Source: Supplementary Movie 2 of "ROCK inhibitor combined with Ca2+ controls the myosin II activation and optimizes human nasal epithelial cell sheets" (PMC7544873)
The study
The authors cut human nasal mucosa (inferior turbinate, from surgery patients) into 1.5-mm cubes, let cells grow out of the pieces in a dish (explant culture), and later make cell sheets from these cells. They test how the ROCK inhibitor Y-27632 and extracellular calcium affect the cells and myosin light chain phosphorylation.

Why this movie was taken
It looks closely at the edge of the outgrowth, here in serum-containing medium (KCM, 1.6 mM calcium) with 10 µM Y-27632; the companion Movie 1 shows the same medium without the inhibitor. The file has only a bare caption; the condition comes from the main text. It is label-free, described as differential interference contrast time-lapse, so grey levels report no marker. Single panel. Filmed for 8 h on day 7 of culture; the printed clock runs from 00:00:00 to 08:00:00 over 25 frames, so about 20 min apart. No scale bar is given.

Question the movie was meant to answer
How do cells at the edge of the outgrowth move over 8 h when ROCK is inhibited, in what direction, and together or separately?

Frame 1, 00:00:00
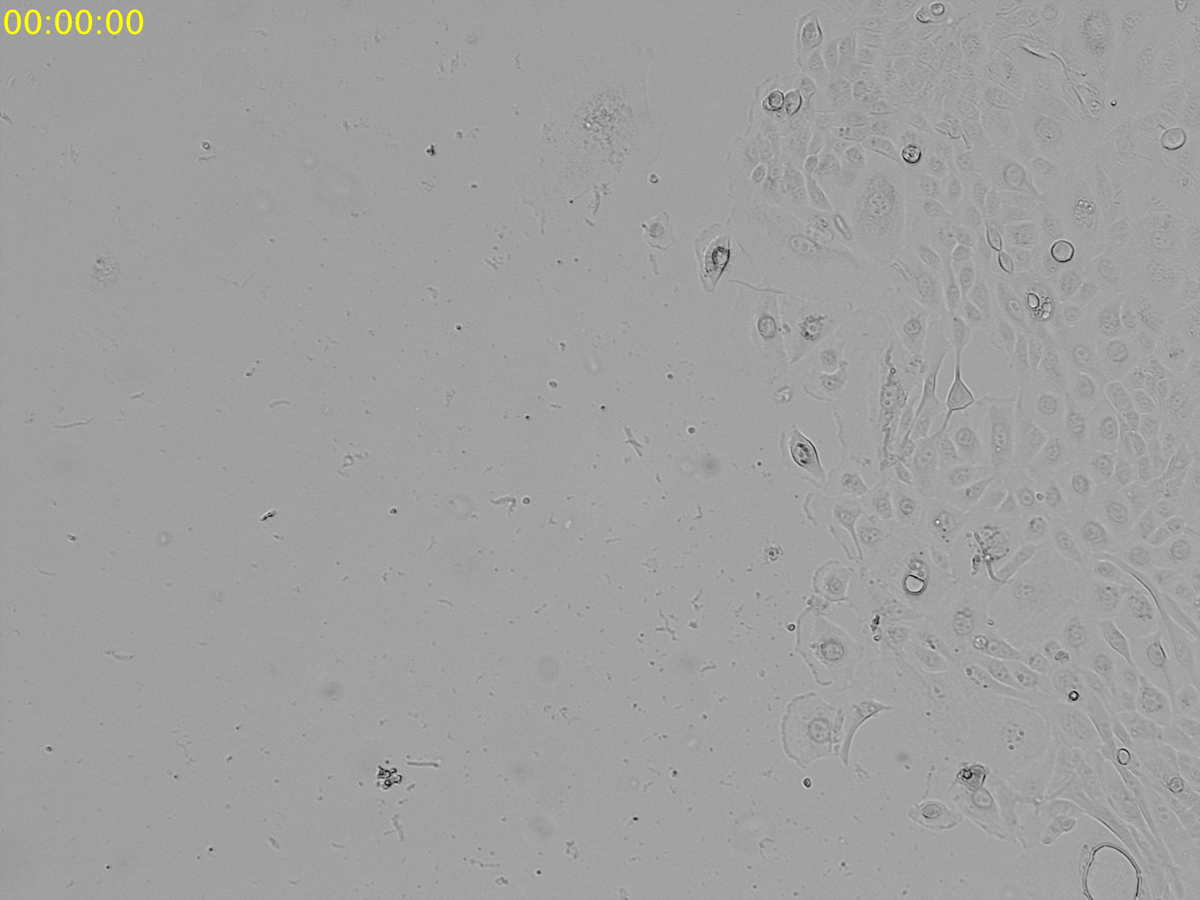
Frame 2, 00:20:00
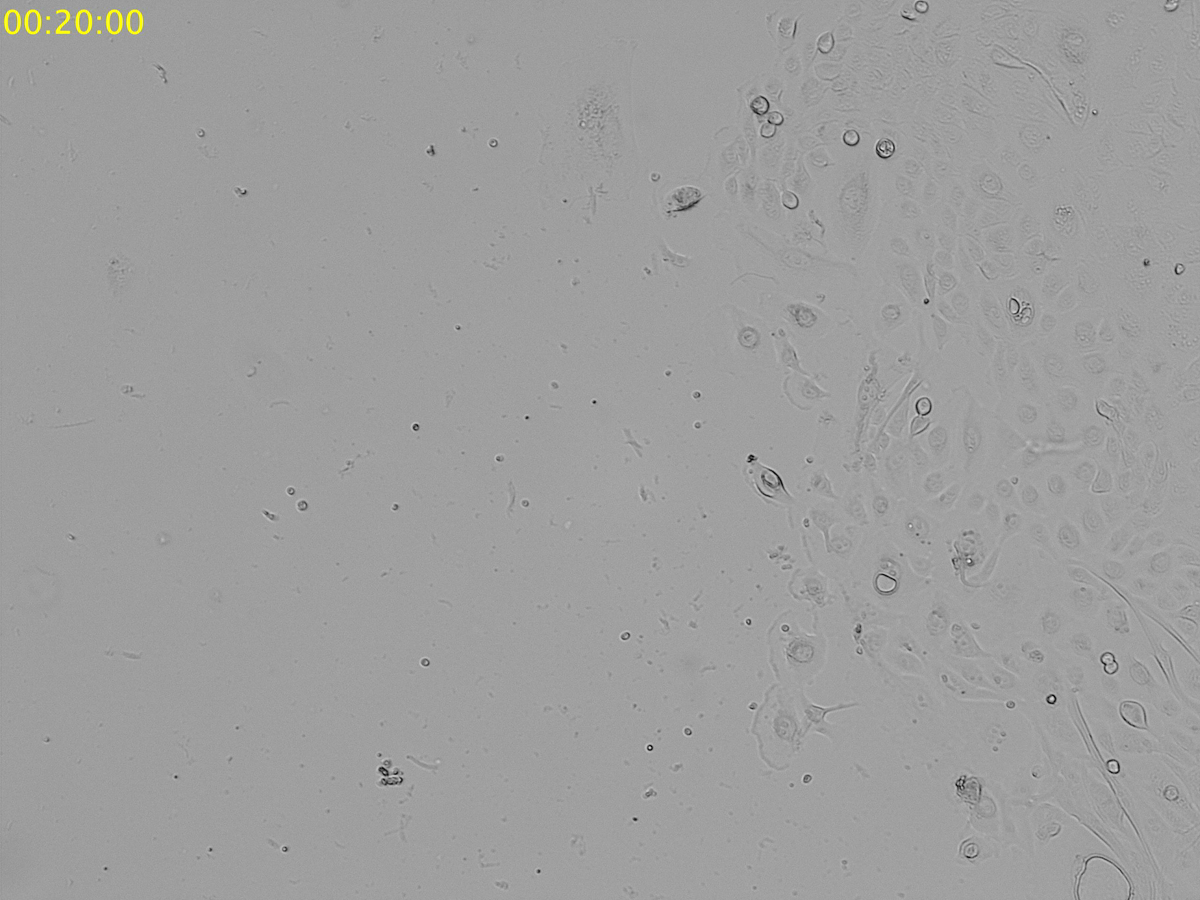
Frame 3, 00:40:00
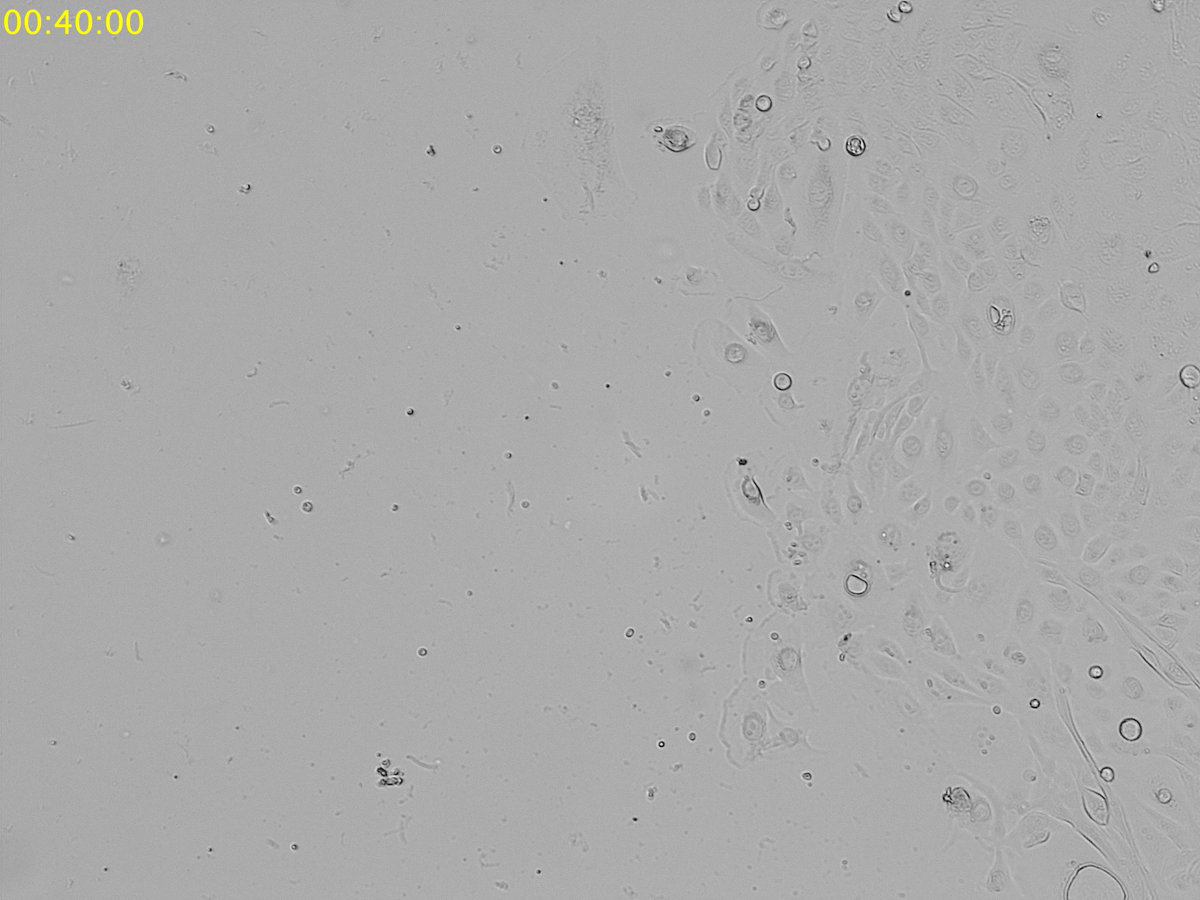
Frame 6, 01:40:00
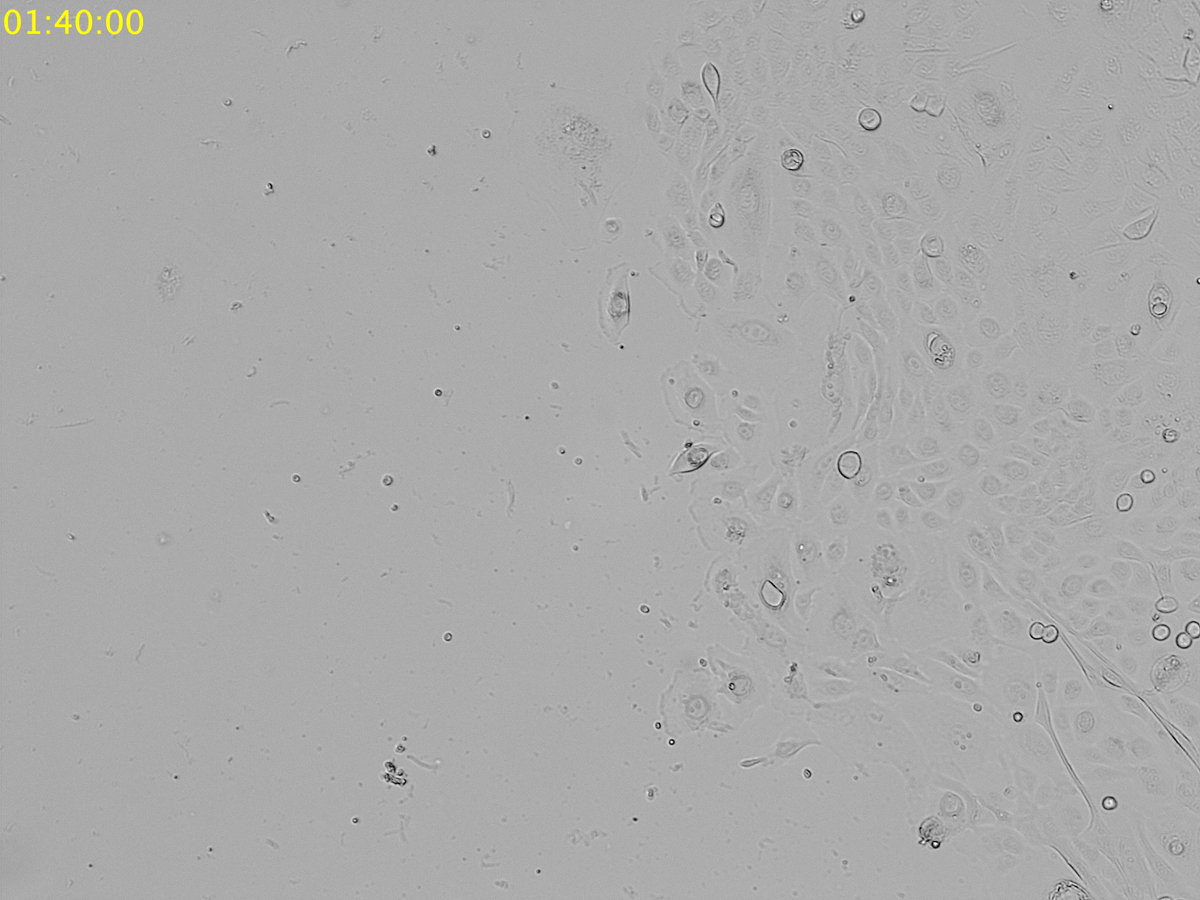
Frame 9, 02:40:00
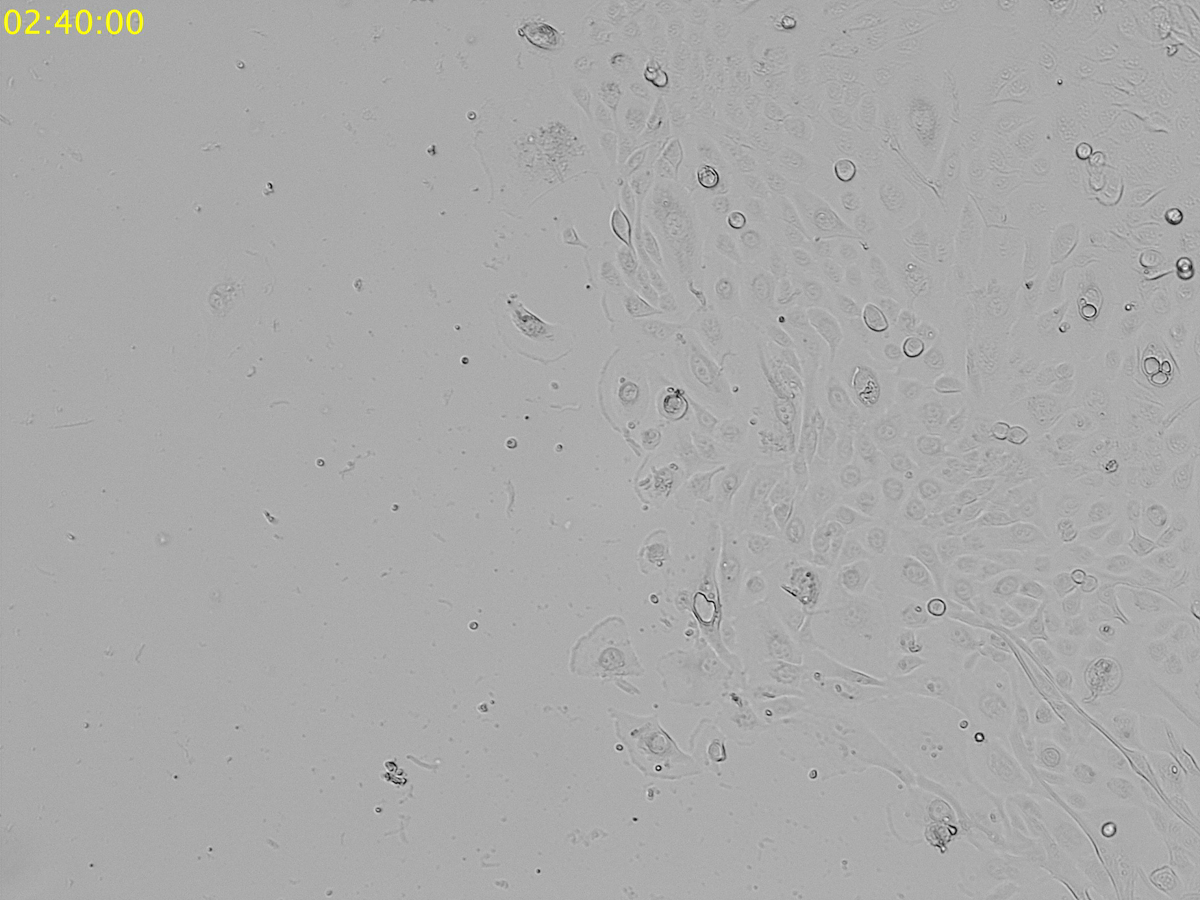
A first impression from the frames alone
A lone cell travels toward the sheet for hours before contact, speeds up on the way, then reverses after meeting it. A faint granular cell visible far out at the start moves toward the sheet in nearly every frame for about five hours, while debris around it stays put. By eye its step per frame roughly doubles after about 02:40, when it becomes a distinct elongated cell. Its long axis from about 03:20 to 04:40 lies across, not along, its path, so it seems to move broadside. It stops at the margin about 05:20 and then moves outward with the front. Such persistence before contact could reflect a soluble or matrix cue from the outgrowth, or simply a persistent random walk. The reversal fits contact-reset polarity. One cell cannot separate these.

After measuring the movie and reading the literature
A lone cell walks inward, meets sheet, turns
In one film of nasal cells grown with a drug that blocks the contractility regulator ROCK, a single separate cell crawled almost straight towards the advancing cell sheet for over four hours, curved along its edge and then moved outward with it, but nothing shows that the sheet attracted it.

What cannot be settled comes first. This is one cell in one movie, with no flow control, no sheet-free dish and no label of cell type. Attraction, persistence and origin from a neighbouring explant cannot be separated by it.

The observation itself holds, for 1 of 1 cell lying far out. A thin, widely spread cell about 530 px ahead of the outgrowth was followed in every frame to 06:20. It crawled towards the sheet almost straight (net over path 0.99 for 2 h 40 min), with 16 of 16 steps inward to 05:20. Fixed debris excludes stage drift. Mean speed rose from 16 to 39 px per frame, with the jump at the change from round pancake to crescent with a leading lamella. Moving broadside is the ordinary posture of a fan-shaped crawler, a persistent mode known in human keratinocytes (PMC10881163).

Three corrections to the first reader. Contact comes near 04:40. The reversal is an arc, from 24 deg at 03:20 through 60 deg along the margin to about 147 deg outward. And not all debris stays put: loose bodies drift towards the sheet too, though upward while the cell goes downward. Carriage is thus unlikely, but flow guidance remains open.

Attraction: the mean aiming error to the nearest margin grew from 18 to 35 deg on approach, unlike neural crest co-attraction, where nearer cells turn directional (PMC3272547). The rise in speed as the gap shrank goes the other way and is what a cue could also give.

Contact: turning was about four times faster from 04:20 on, but the test depends on the cut-off (p 0.02 to 0.09) and is not significant at the contact frame itself; the turn began before bodies touched. Contact is a plausible contributor, not a shown trigger. A second detached cell moved outward in 16 of 16 steps, faster once the sheet reached it, but never reversed, so the reversal stands at 1 of 2 detached cells tracked.

The authors write that with inhibitor epithelial cells 'only moved toward the periphery' and some migrated individually. If epithelial, this cell is a single unmentioned exception. Movie 1 has no comparable cell, so no claim about ROCK is possible. Figs 1, 2, 5 and 6 do not plot it; the supplementary PDF was not available.

Verdict: a real anecdote, most likely persistent fan-mode crawling followed by redirection at the margin. Redirection at epithelial borders is known (PMC6589087). Only the setting is new.

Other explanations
(1) Cell leaving a neighbouring explant. For: several pieces per dish (Fig 1A), far out at f1. Against: no second outgrowth in view. Untestable; about 0.35, compatible with the best reading.
(2) Soluble or matrix cue from sheet. For: every step before contact is sheetward and speed rises as the gap shrinks. Against: aiming error grew; cell slowed and veered before contact; the second cell went outward 16 of 16 steps, though so near the sheet that it is a weak test. About 0.15.
(3) Medium flow. For: loose bodies in the open dish drift towards the sheet and upward (5 of 5 hand-selected linked tracks starting f3-f7; of all 10 links starting f3-10, including margin features, 6 right and 7 up). Against carriage: the cell goes right and DOWN, is spread with a lamella, and fixed debris stays. Passive carriage 0.03; flow-guided crawling 0.07, not excluded.
(4) Intrinsic turning without contact effect. For: same sense of turn throughout most of the path, start before contact, non-significant p at f15. Against: about four-fold faster turning from f14. About 0.35.
(5) Identity swap: below 0.03 up to f20, greater after f21.
(6) Stage drift: rejected.

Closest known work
Nearest: PMC10881163 (opened, passages): normal human epidermal keratinocytes migrate persistently in fan shape with a broad lamellipodium. Same: shape and persistence. Differs: skin cells, no approaching sheet, no ROCK-inhibitor passage in what I read. Left as new: only the setting, one nasal-culture cell under Y-27632 meeting an outgrowth.
PMC3272547 (opened, passages): scattered neural crest cells move randomly beyond 300 um and directionally when nearer, often joining the cluster, via C3a/C3aR. Same: lone cell reaches cluster. Differs: many cells with knockdown; here aim worsened on approach.
PMC6589087 (opened, passages): fibroblasts stop and fibrosarcoma cells are repelled on meeting an epithelial sheet. Same: redirection at a margin. Differs: heterotypic, no inhibitor.
PMC5039689 (opened, passages): fish keratocyte persistence depends on stiffness. Same mode, other cell.
PMC6934852 (not opened; abstract): ROCK blockade caused loss of migration in primary human keratinocytes, contrasting with this motile cell.
PMC4552721 (not opened; abstract): contact inhibition of locomotion in neural crest.
PMC10508688 (opened, no match for migration words): not informative.

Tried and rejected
Stage drift. Identity swap before f20. Passive carriage: loose bodies drift sheetward but along another direction. Links near the moving margin were not used as evidence of flow; this is a judgement by eye, and the unfiltered count is given under rivals. Homing: aiming error grew instead of shrinking. Contact as proven trigger: turn test not significant at the contact frame, p 0.087. Second cell as a repeat of the reversal: no, outward from the start. Sheet mask from f15, tracker axis in f1-9 and tracker output at f21: not used. Movie 1: no matching cell. Searches for airway or epithelial cells attracted to their own sheet found no match.

